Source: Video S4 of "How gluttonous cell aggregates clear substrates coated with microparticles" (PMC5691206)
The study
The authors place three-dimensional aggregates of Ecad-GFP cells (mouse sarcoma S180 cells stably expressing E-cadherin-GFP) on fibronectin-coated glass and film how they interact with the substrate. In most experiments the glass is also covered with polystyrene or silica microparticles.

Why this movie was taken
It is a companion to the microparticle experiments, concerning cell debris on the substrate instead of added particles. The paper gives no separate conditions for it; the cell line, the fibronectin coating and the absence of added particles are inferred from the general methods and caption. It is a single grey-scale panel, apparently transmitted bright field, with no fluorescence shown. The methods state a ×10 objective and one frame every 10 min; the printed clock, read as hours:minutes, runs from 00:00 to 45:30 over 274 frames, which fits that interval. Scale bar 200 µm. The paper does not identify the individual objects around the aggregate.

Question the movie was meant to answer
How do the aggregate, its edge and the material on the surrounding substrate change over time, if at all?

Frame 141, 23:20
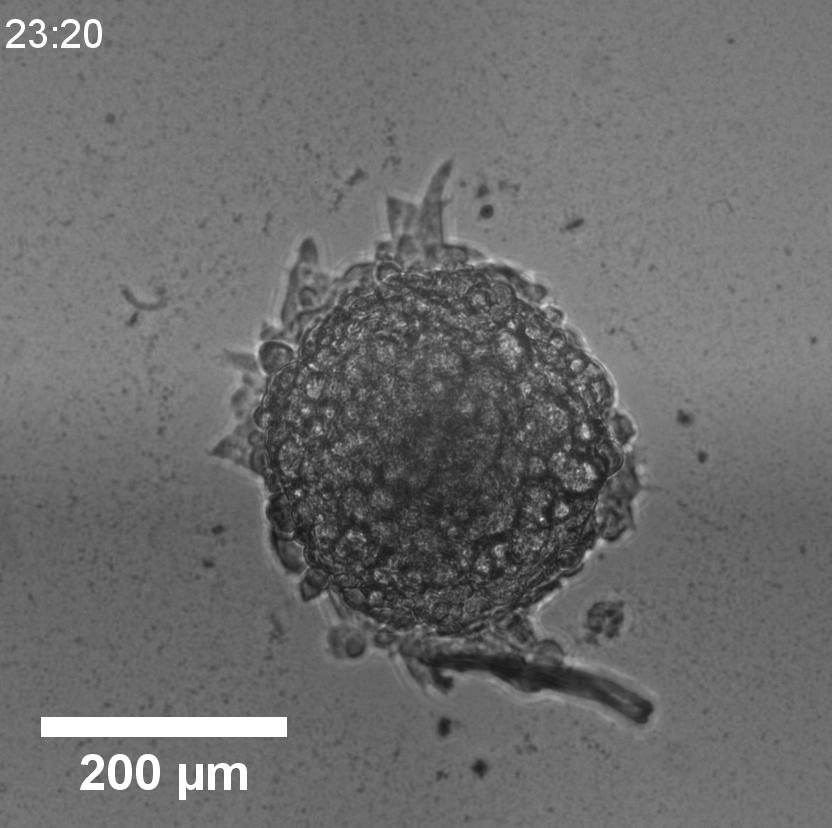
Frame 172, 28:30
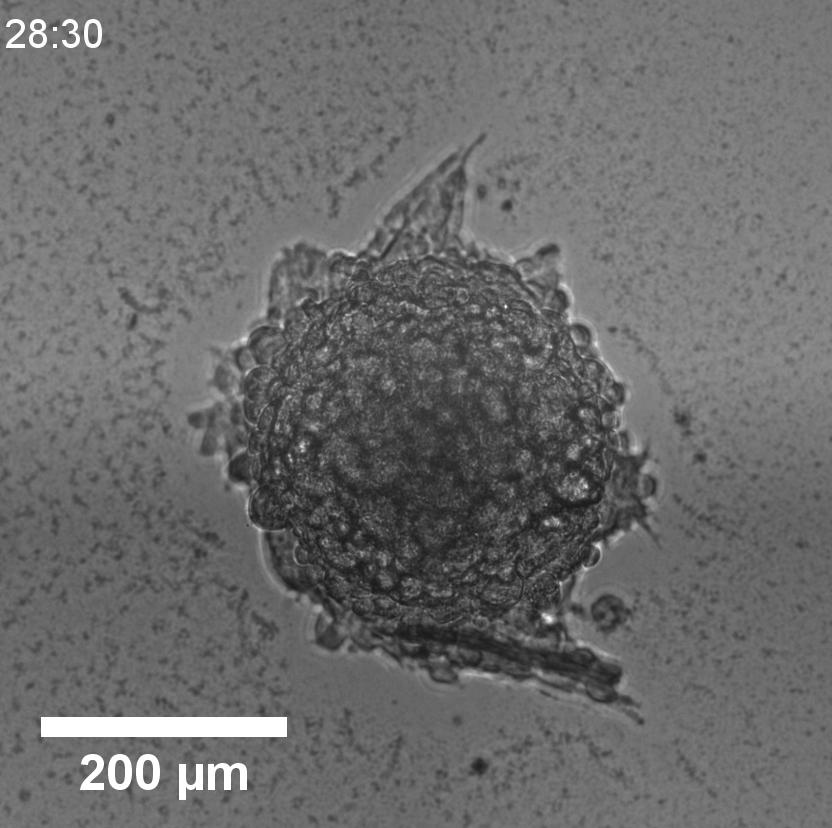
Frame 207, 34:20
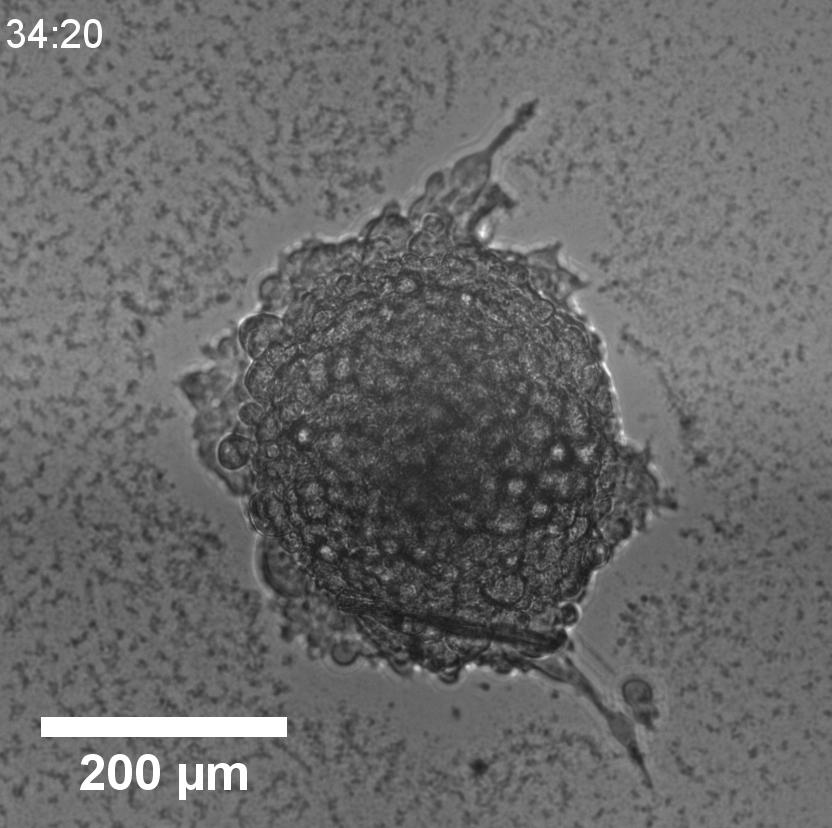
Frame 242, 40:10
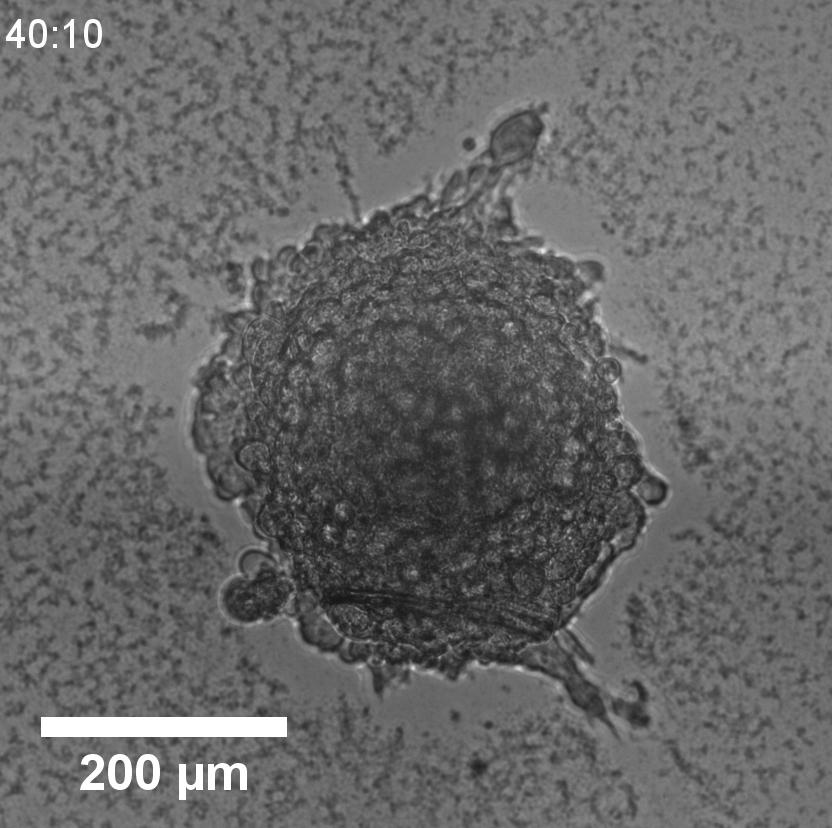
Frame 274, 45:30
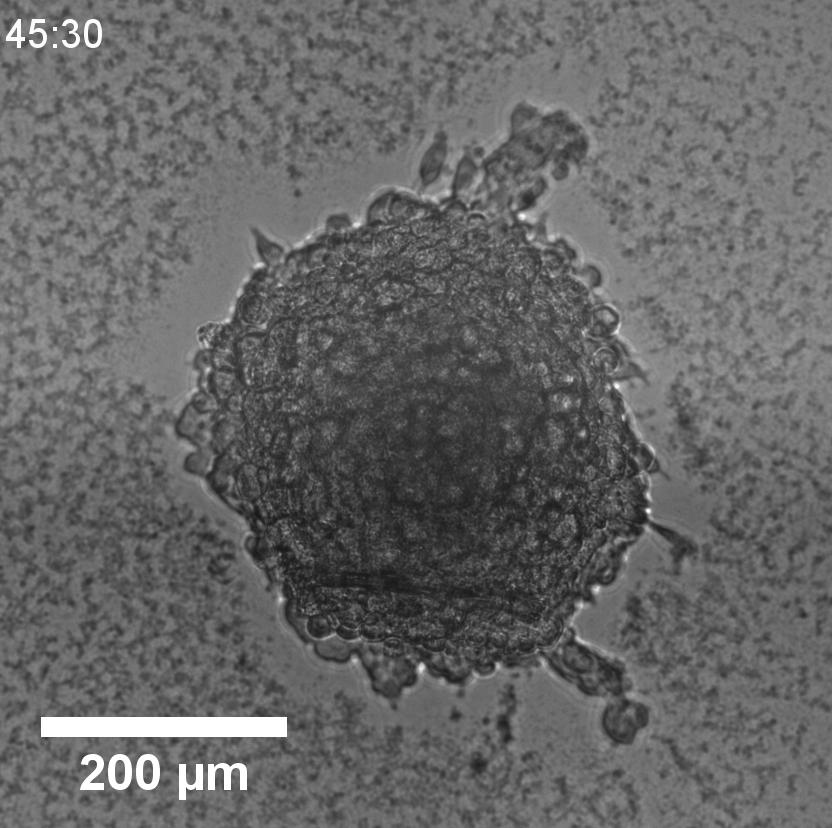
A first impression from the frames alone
The cleared belt follows the outline even where no protrusion crosses it. Specks are sparse along almost all of the rim and beside the long fingers, including smooth stretches where no process is visible. Visible fingers explain some discrete clearances late in the movie, but not obviously a continuous belt. Either thin lamellipodia or filopodia below bright-field contrast sweep the glass, or cells alter the coating so that specks do not form or stick there, for example by pericellular proteolysis or fibronectin removal. The two differ: sweeping moves existing specks, whereas prevention leaves glass that was never covered. The early belt appears while specks elsewhere are still becoming denser, so prevention is plausible. The optical halo may exaggerate the innermost part.

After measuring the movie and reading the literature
Specks rarely settle next to the cell clump
In one movie, as specks slowly coat the glass around a spreading clump of cells, a strip roughly 20–30 micrometres wide along most of its edge stays nearly free of them, because few appear there and because those that do are more often lost, and the strip slowly fills again where the edge does not follow.

A ball of E-cadherin-expressing sarcoma cells spreads over two days on glass that slowly becomes speckled. The reader saw a speck-poor belt along nearly the whole rim and suggested that specks might never settle there. The cause cannot be tested here: there is no membrane label, no fibronectin label and no inhibitor, and this is one aggregate.

The belt is real. At frame 170 specks cover 6% of glass 12–16 µm from the outline and 19% at 40–50 µm; at frame 190, 9 and 23%. Flicker from loose specks is also low near the rim, in 16 of 24 sectors at frame 111 and 19–21 of 24 at frames 126–191, against 1–8 of 24 before frame 75; by frame 263 it is only 9. So the belt begins earlier than stated, is incomplete, and fades late. It follows a thin finger as well as the ball.

Optics is unlikely to be the whole cause, since the dip is absent early and specks near the rim are visible where present. The innermost 10 µm is unreliable. A non-living fibre has no dip, but that control ends at frame 96, before the belt is clear.

Prevention and removal separate in part. At frame 190, 60% of belt pixels had neither held lasting specks nor been under a visible cell; by frame 274 only 9%, with strong dependence on threshold. For frames 145–170 bare glass 12–20 µm out becomes covered about five times less often than at 40–60 µm, and covered glass at 8–12 µm loses its specks over ten times as often. So 'all belt pixels first carry specks' fails, and removal also occurs. Before frame 145 neither contrast holds against far glass: gain peaks at 40–60 µm and loss is as high far away.

A lasting coating change fits poorly, because old belt glass still outside refills to 64%, and to 85% where the edge is then 25–60 µm away. I favour continual capture by thin processes, seen directly for some spikes at frames 200–224 but inferred for most of the rim. Against it, mean inward motion is near zero and the gain deficit is wider than the loss excess, which leaves a short-range sink or reversible secreted effect open.

The paper already reports that spreading cells cleaned the debris. I found no standoff belt described there. Its three bead movies show clearing within the film, 0 of 3 a bare belt, and test this poorly. This is a modest refinement of a reported effect.

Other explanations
1. Lasting change of the coating, so that specks do not form or stick (about 12%). For: never-covered glass, low gain. Against: f190 belt pixels still outside the aggregate were 64% covered at f274, and 85% where the edge was then 25–60 µm away against 51% at 8–16 µm. Not excluded: those last values are still below the 95% of far glass.
2. Short-range depletion of suspended specks by uptake at the surface, or a reversible secreted effect, without sweeping processes (about 22%). For: graded fall in flicker over 30–40 µm, gain deficit wider than loss excess. Against: does not remove attached specks; medium convection unknown.
3. Settling shadow of the overhanging ball (about 6%). Against: belt lies outside the projected outline and beside a thin finger. The non-living fibre shows no dip at f86–96 (1.86 at 6–9 µm, 1.68 at 40–60 µm), while pooled aggregate values already fall to 1.60 vs 1.97 at f96; but this control is weak, since it ends before the belt is clear by sectors.
4. Halo or contrast loss as the whole cause (about 8%). Against: no dip at f11 or f71; specks seen within about 15–20 µm of the rim at 0, 30 and 210 degrees. For: speck area also falls within about 9 µm of isolated debris, and still slightly at 9–12 µm at f150, so the innermost 10 µm is unreliable.
Speck identity (debris, protein precipitate, microbes) cannot be told.

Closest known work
PMC5691206 (opened, the source and the only paper opened): same clearing by spreading aggregates, attributed to uptake under the advancing film. Left as new: the standoff belt, the low gain of specks in it and its refilling. It cites single cells that vacuum-clean sedimented gold nanoparticles and leave a bare trail (known to me here only through its summary). PMC2518865 (search abstract only): virus particles carried inward along filopodia and retraction fibres of HeLa cells. PMC9139458 (search abstract only): platelets capture bacteria through filopodia and lamellipodia. PMC3012653 (search abstract only): sedimentation and diffusion dosimetry in culture, no lateral belt in the abstract.

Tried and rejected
First two outline masks leaked or failed late; their late profiles were discarded. 'Ever a dark pixel' as history saturates with noise; replaced by sustained local coverage. Isolated-debris control: inconclusive within about 10 µm because of filter ringing, no belt beyond that from f170 on. Fibre control after f96: no usable pixels. Systematic inward flow: mean near zero at the rim. Onset at f96 withdrawn, since 7 of 24 sectors is within baseline. Bead-movie profiles start at the ball, not the film edge, so do not test a standoff. In f120–145 gain was as low at 100–200 µm (0.028) as near the rim (0.026), with a peak of 0.094 at 40–60 µm, so early suppression is relative to a nearby peak only.

